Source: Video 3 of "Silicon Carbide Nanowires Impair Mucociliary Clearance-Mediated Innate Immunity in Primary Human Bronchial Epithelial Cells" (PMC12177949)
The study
The authors apply silicon- and carbon-based particles to primary human bronchial epithelial cultures (MucilAir, healthy donor) grown at an air–liquid interface, with ciliated, goblet and basal cells, and test what happens to mucus, cilia and the cells.

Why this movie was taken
It belongs to the mucociliary clearance assay, which compares control cultures with cultures given silicon carbide nanowires on the apical surface once a day for 4 days (here most likely 50 µg/cm²). Polystyrene beads 30 µm across were placed on the apical surface as tracers. One panel, no fluorescent marker, Olympus BX51 microscope, 5× objective, room temperature. 60 images at 4 per second, about 15 s. No clock or scale bar. The paper does not identify the dark patches or fine specks.

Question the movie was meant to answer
Do the beads on the culture surface move, and if so how fast and in which directions?

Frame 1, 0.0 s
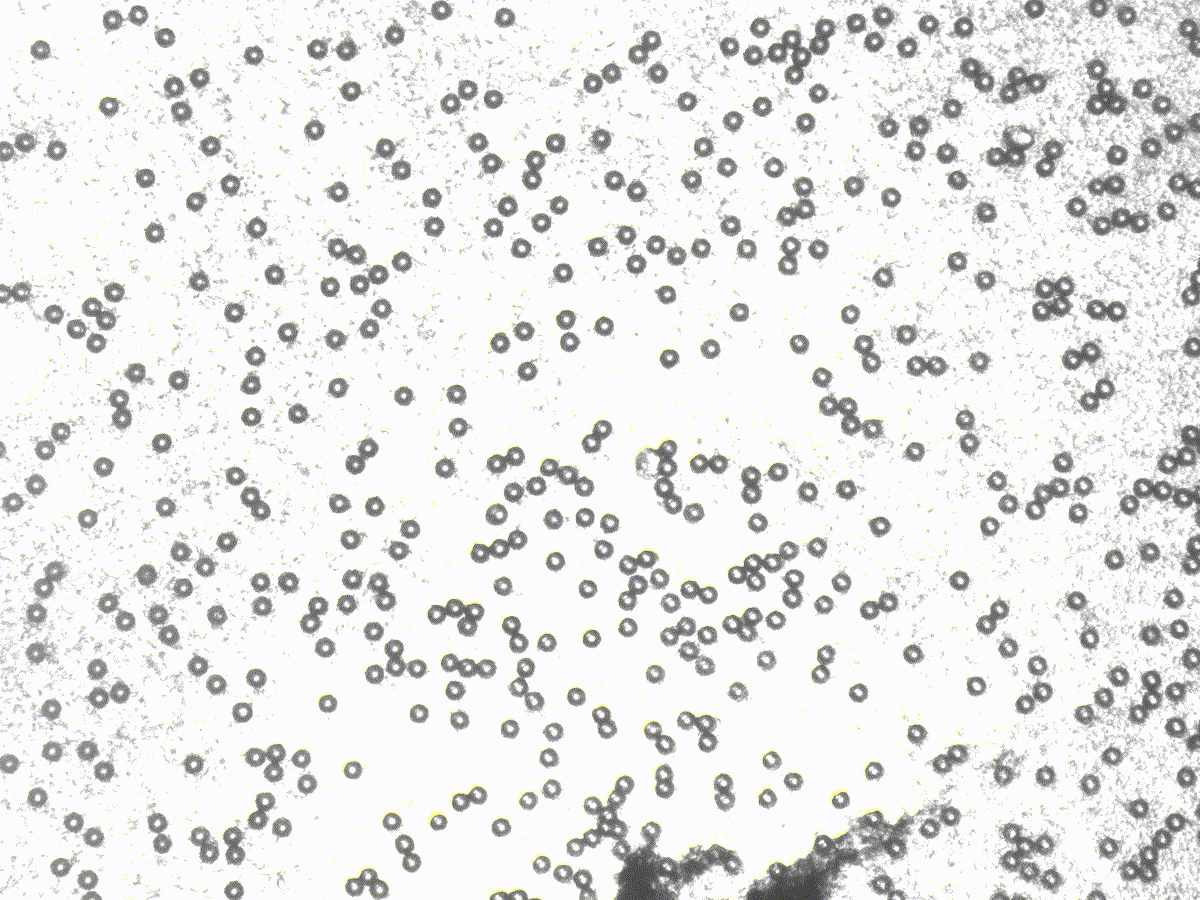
The epithelium under these beads is a human bronchial sheet in which ciliated cells beat in a thin watery layer, goblet cells secrete the mucus above it, and basal cells replace both. Normally the cilia tips catch the mucus on the forward stroke and return through the fluid below. If neighbouring cells beat along a shared axis, their strokes add up to directional transport; if they do not, mucus stalls or swirls locally. At this magnification neither cells nor cilia are resolved, so the 30 µm beads, each probably spanning several cells, must report the combined output of beating, mucus properties and coupling between them. Room temperature would itself slow the beat.

The surface now carries hundreds of beads, spread singly and in short chains or small clusters across a field about 2 mm wide, judging by bead size. They have not been swept into one pile, but a single image cannot say whether they are moving. Fine specks are densest toward the margins, and dark matted patches lie at one edge with beads against them. These could be nanowire aggregates, perhaps bound in mucus, though cell debris is possible. If such material stiffens or anchors the mucus, beads should lag or stop; intact, coordinated clearance should carry neighbours along together.

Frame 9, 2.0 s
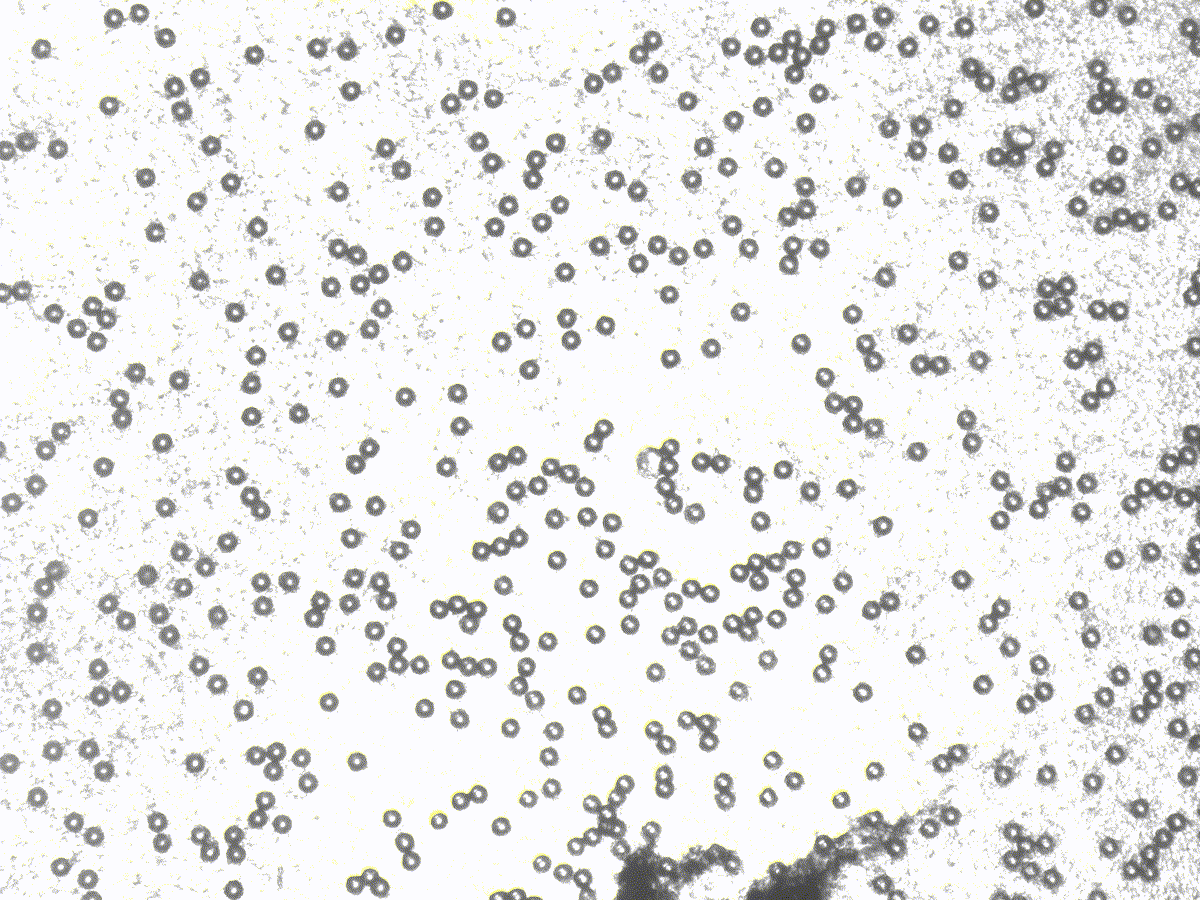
The surface is creeping, not being swept. Over 2 s most beads hardly move relative to their neighbours. Beads along one margin gain only about 1 µm, and those lodged in the dark mats hold position along with the mats themselves, which rules out simple stage drift. Across the middle the typical bead shifts about 3 µm, broadly the same way, toward the opposite, heavily specked margin. Only about ten of several hundred gain more than 8 µm: the fastest advances 18 µm, roughly 9 µm/s, inside the specked zone, and another covers about 15 µm beside the mats. In other studies, untreated human airway cultures carried 30 µm beads at about 9 µm/s (PMC8285531) to 80 µm/s (PMC6174573).

The shared bias suggests some directional drive from the cilia survives, though residual fluid flow could contribute. Fast beads lie beside nearly still ones, so the beads do not ride one rigid sheet. Perhaps mucus, with or without nanowires, tethers most beads while a few ride looser fluid; weak or patchy beating, worsened by room temperature, would look similar.

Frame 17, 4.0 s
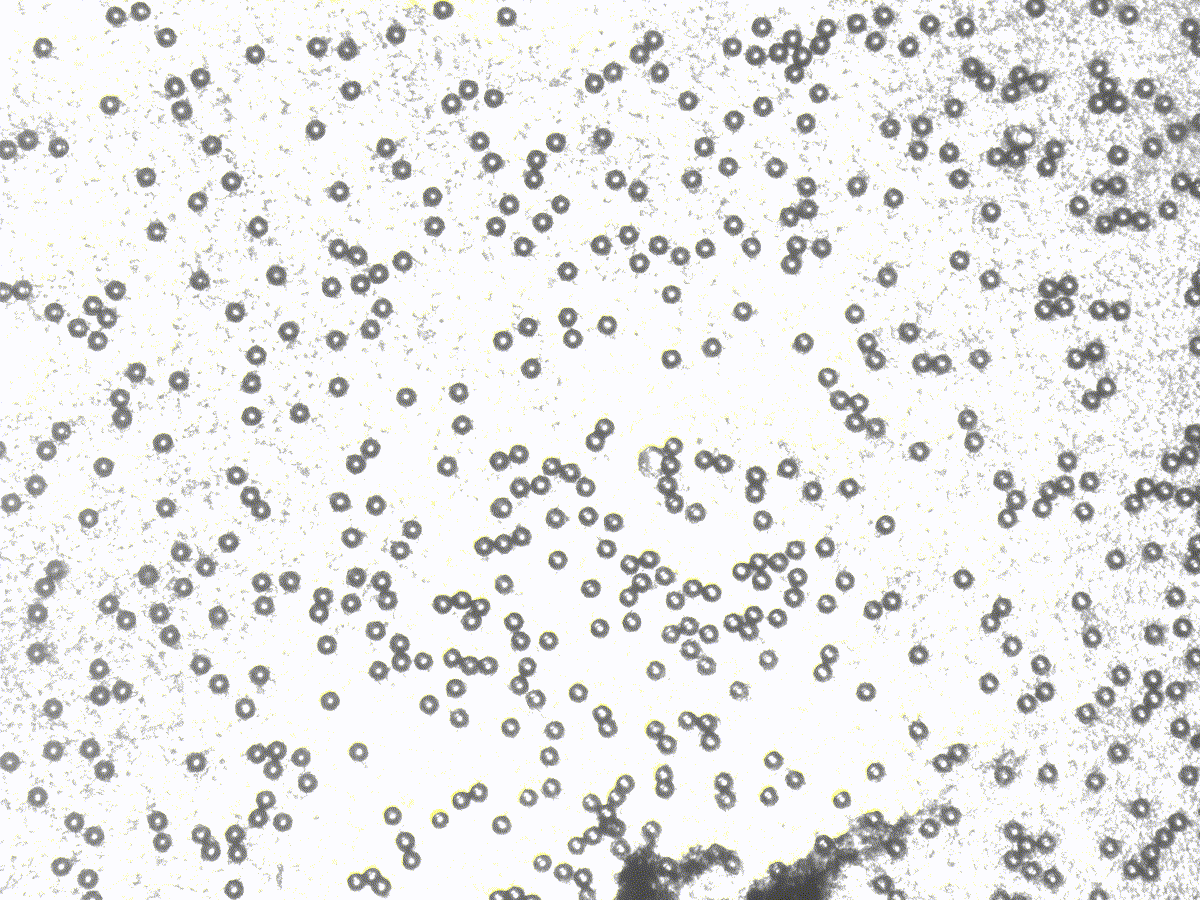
The epithelium keeps up the same weak, uneven drive. The typical bead in the middle of the sheet again gains about 3 µm in 2 s, near 1.3 µm/s, toward the heavily specked margin. The quickest bead covers about 15 µm, over 7 µm/s, and several cover about 10 µm. That quickest bead lies beside the dark mats and heads away from them, about 50° off the common drift, while beads 80–90 µm from it gain about 1 µm; cells there probably push along a different axis. The bead that led at first, in the specked zone, slows from 18 to 12 µm as it nears others. Beads at the opposite margin and on the mats still barely move.

The creep is steady, without obvious rocking or reversal, so a persistent push is more likely than a brief disturbance. Short chains mostly travel intact, probably bridged by mucus or simple adhesion. In some, though, the leading and trailing beads advance unequally, as expected if drag or beating differs over tens of micrometres. No swirl has formed, which suggests the cilia keep some shared direction but transmit little of it to the surface. Slow fluid flow remains an alternative, and the mats' stillness does not show that they cause the slowing.

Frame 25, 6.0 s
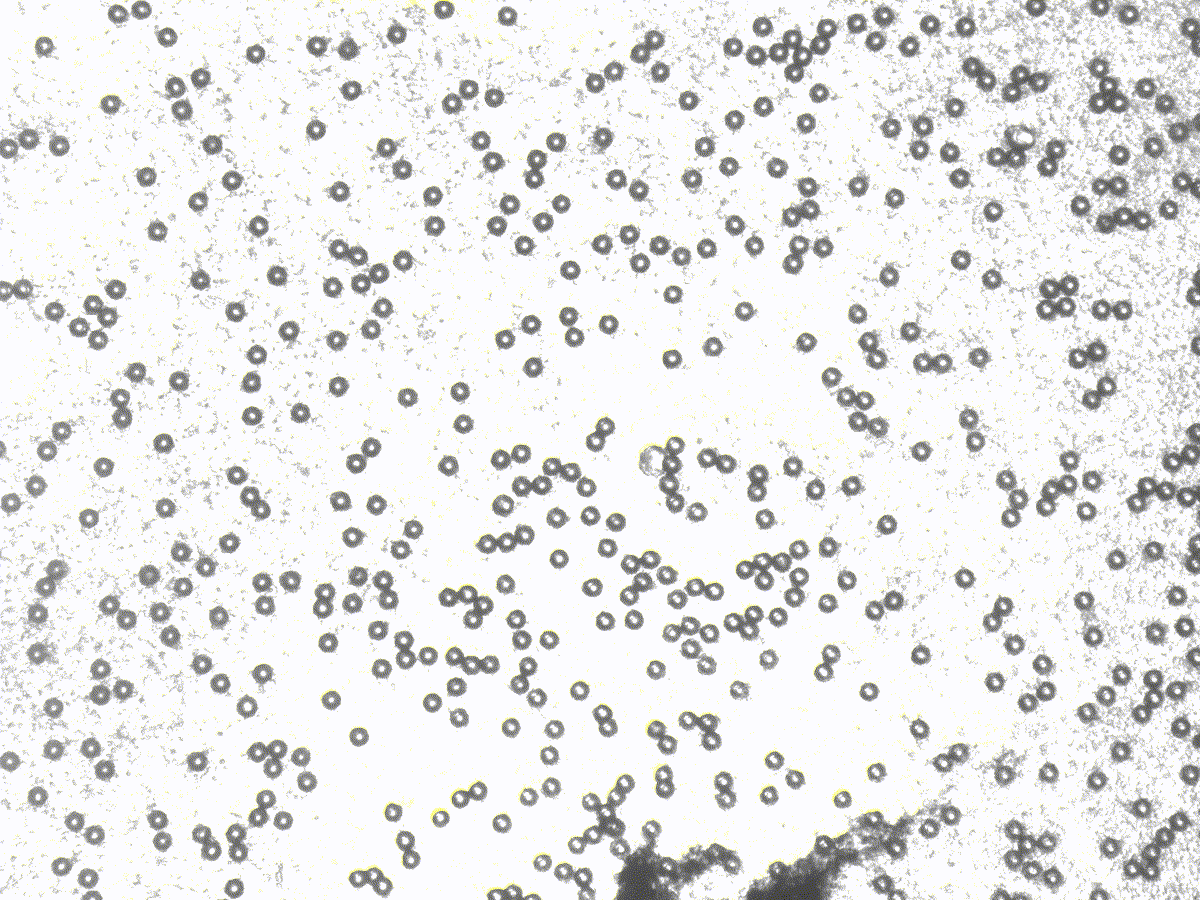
The sheet still transports feebly, and now the unevenness shows inside small groups of beads. Most beads in the middle gain 2–4 µm in 2 s, in the same direction as before. The bead beside the dark mats speeds up to about 24 µm, or 12 µm/s, and now heads about 60° away from the common drift, while beads about 90 µm from it gain only 1–2 µm. In a cluster of four touching beads, the trailing two advance about 13 µm each but the front two only 4–5 µm, so the cluster turns and begins to fold. Another fast pair likewise closes on slower beads ahead.

Such shear within about 60 µm argues against one uniform fluid current carrying everything. More likely, local cilia push unequally, or mucus strands hold some beads harder than others; this movie cannot separate the two. Beads in the densest specks at the far corner gain about 1.5 µm, roughly half the rate of the middle, so the drift weakens there. Stiffer mucus or weakly beating or non-ciliated cells beneath would both do this.

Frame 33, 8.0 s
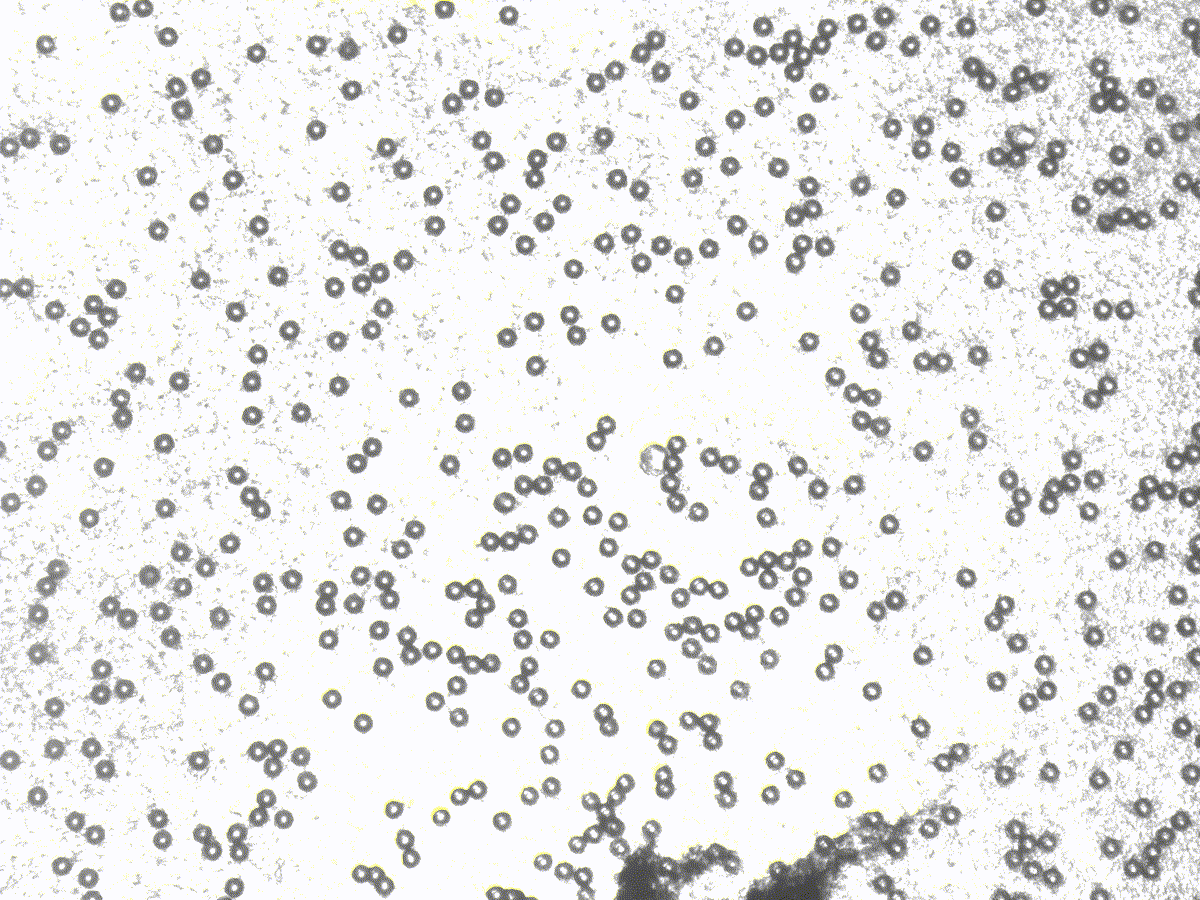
The weak clearance persists, and drive and drag still differ between sites less than 100 µm apart. Most central beads creep 2–4 µm in 2 s toward the heavily specked margin. The fast bead beside the dark mats covers another 22 µm, or 11 µm/s, but its path is bending back and now lies about 45° from the common drift. Slower beads on that side creep about 2 µm, mostly turned the same way, so the local axis itself is probably turned there, by curved beating or by flow passing the mats. Its sustained progress makes a snapped mucus strand recoiling unlikely.

The four-bead cluster keeps folding, its trailing pair gaining about 14 µm while the other two gain only 3–4 µm. Elsewhere in the middle, one bead gains about 14 µm and closes on a slower neighbour. One bead at the edge of the specked zone brakes sharply, from about 10 µm in each earlier 2 s step to under 3 µm, while a neighbour roughly 75 µm away keeps moving at 2–3 µm/s. A sticky mucus strand or a patch of cells that beat weakly could stop it.

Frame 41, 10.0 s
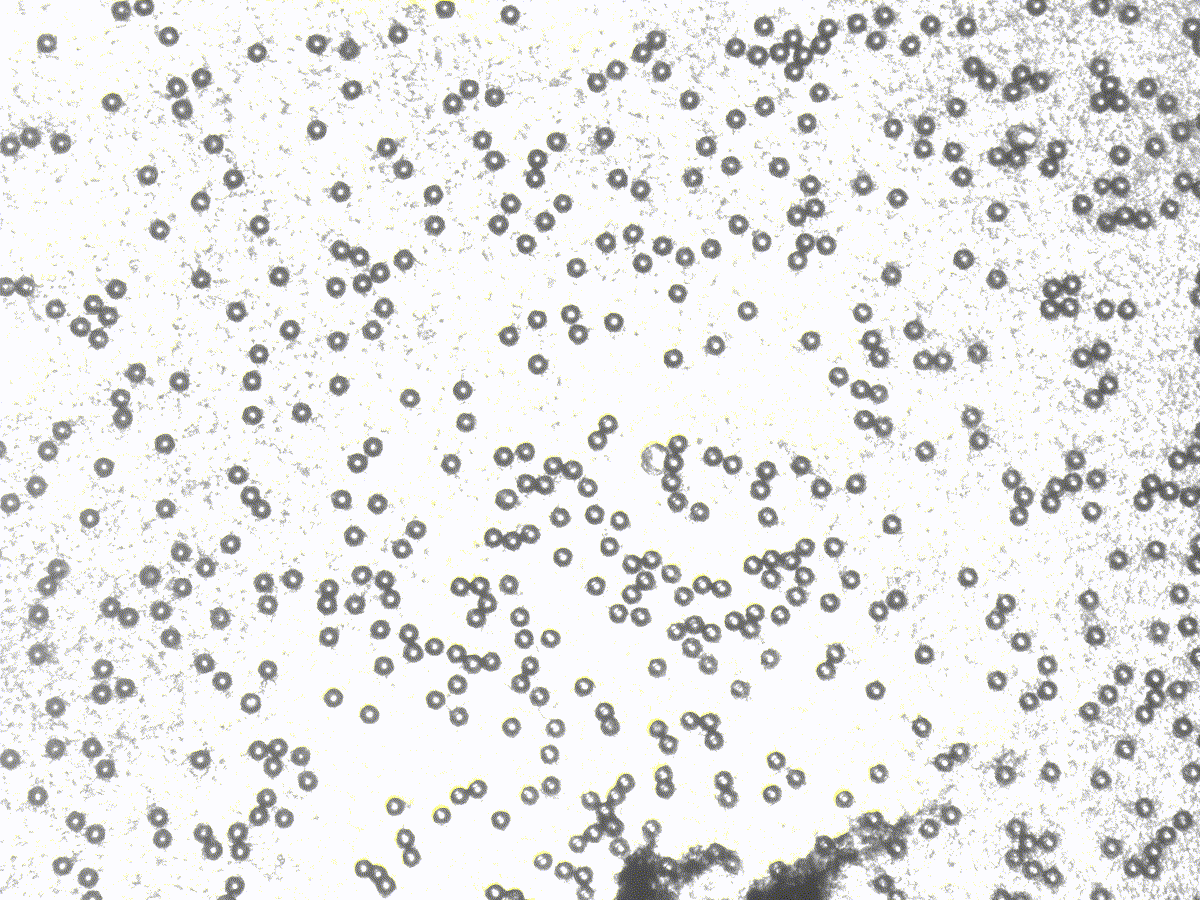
The sheet keeps its feeble clearance with no recovery overall. Most central beads gain 2–4 µm in 2 s toward the heavily specked margin, while those on the mats barely move and those in the dense far corner gain about 1 µm.

The fast bead beside the mats keeps going, so its drive has lasted 10 s, but it slows to about 17 µm (8 µm/s) and turns closer to the common drift, about 25° from it. A bead roughly 60 µm away gains under 3 µm. Probably it has left one group of cilia for cells beating along a different axis, or stiffer mucus is deflecting it.

In the four-bead cluster, the trailing two now advance 9–10 µm, slower than the 14 µm before, as the cluster folds against the front two, which gain under 3 µm. Contact with held beads probably adds drag. Elsewhere a touching pair advances 11–13 µm, so contact alone does not halt beads; mucus tethering or weak beating beneath the slow ones is likelier. The bead that braked at the edge of the specked zone now gains only about 1 µm, so its arrest is lasting.

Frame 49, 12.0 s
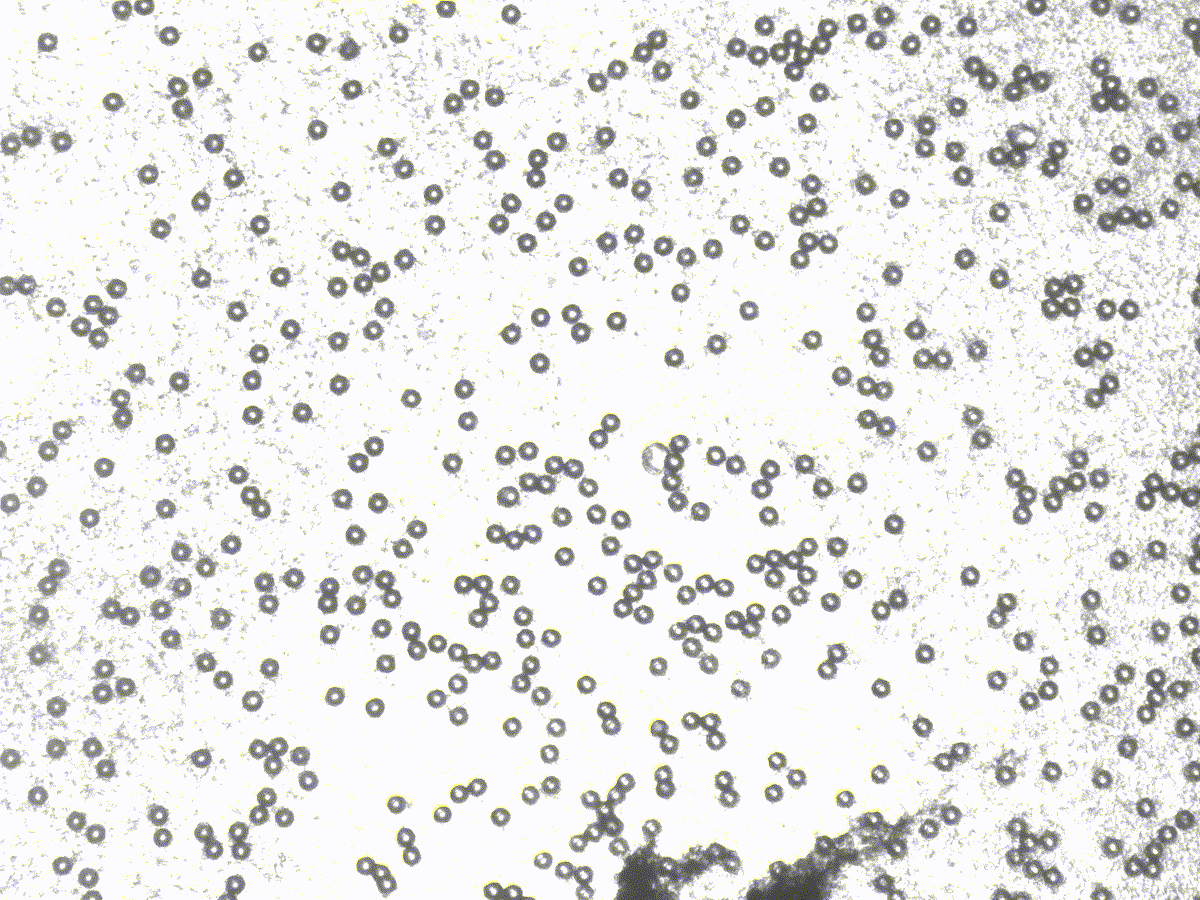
The epithelium still gives the same faint, lopsided push: most central beads gain 2–5 µm in 2 s, those at the opposite margin about 1 µm, and those on the mats almost nothing. The fast bead beside the mats slows again, to about 13 µm (7 µm/s), now only some 20° off the common drift; a bead about 60 µm away gains about 3 µm. It is probably crossing weaker cilia or mucus with more grip. The trailing pair of the four-bead cluster drops to about 6 µm, so the fast minority is thinning while the common drift holds.

Along the heavily specked margin, beads in the densest corner gain about 1 µm, but groups farther along gain about 3–4 µm, as much as those in the clearer middle. The specks themselves stay where they were while beads move among them. They are therefore not cargo in the moving layer; they probably lie in or under the cells or stick to them, and their density alone does not predict arrest. A touching pair again advances 9–11 µm, showing that transport continues where drive exceeds drag.

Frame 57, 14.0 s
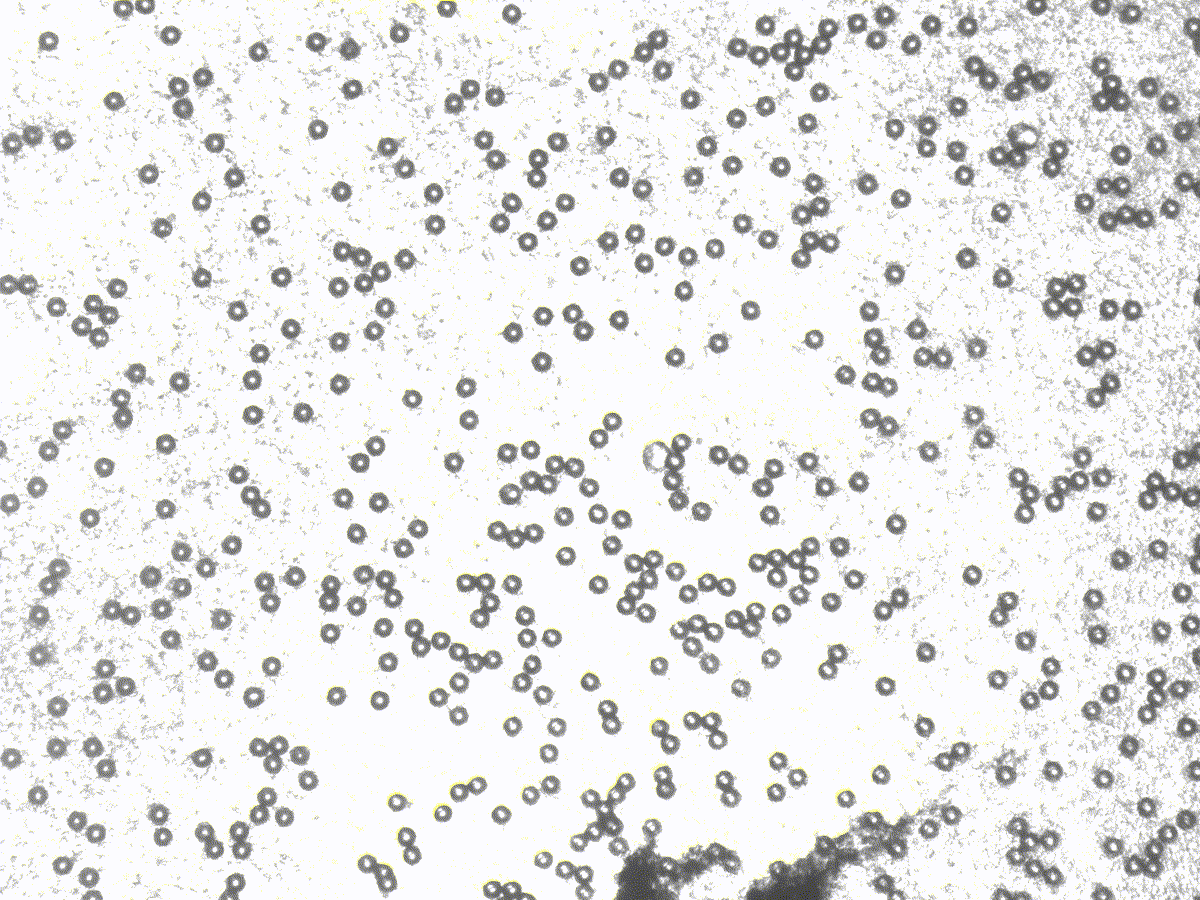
The cilia keep up their weak push, with no recovery or reversal of the common drift, but the fast minority has dwindled. Most central beads gain 2–4 µm in 2 s, while those on the mats stay fixed and those in the densest corner and at the opposite margin gain about 1 µm. Only three beads now exceed 8 µm, against about a dozen in each of the first 2 s steps. The bead beside the mats covers about 13 µm again (7 µm/s), so its drive has levelled off; the trailing pair of the four-bead cluster is down to 4–5 µm from its peak of 14.

A touching pair again advances, the rear bead by 11 µm and the front one by 9, and they now overlap in view, so the rear one is probably riding over its partner. Another pair alongside gains only 3–4 µm. In a chain that is forming, rear beads gain about 6–8 µm and front ones about 2 µm, so it is compressing. Such contrasts fit local differences in ciliary push or mucus grip better than bulk flow alone; crowding probably adds drag as fast beads reach slow ones. At these speeds, a typical central bead has moved about 18 µm in 14 s, little over half its own diameter. Clearance is directional but poorly coupled; whether nanowires or room temperature cause this cannot be read from this culture alone.

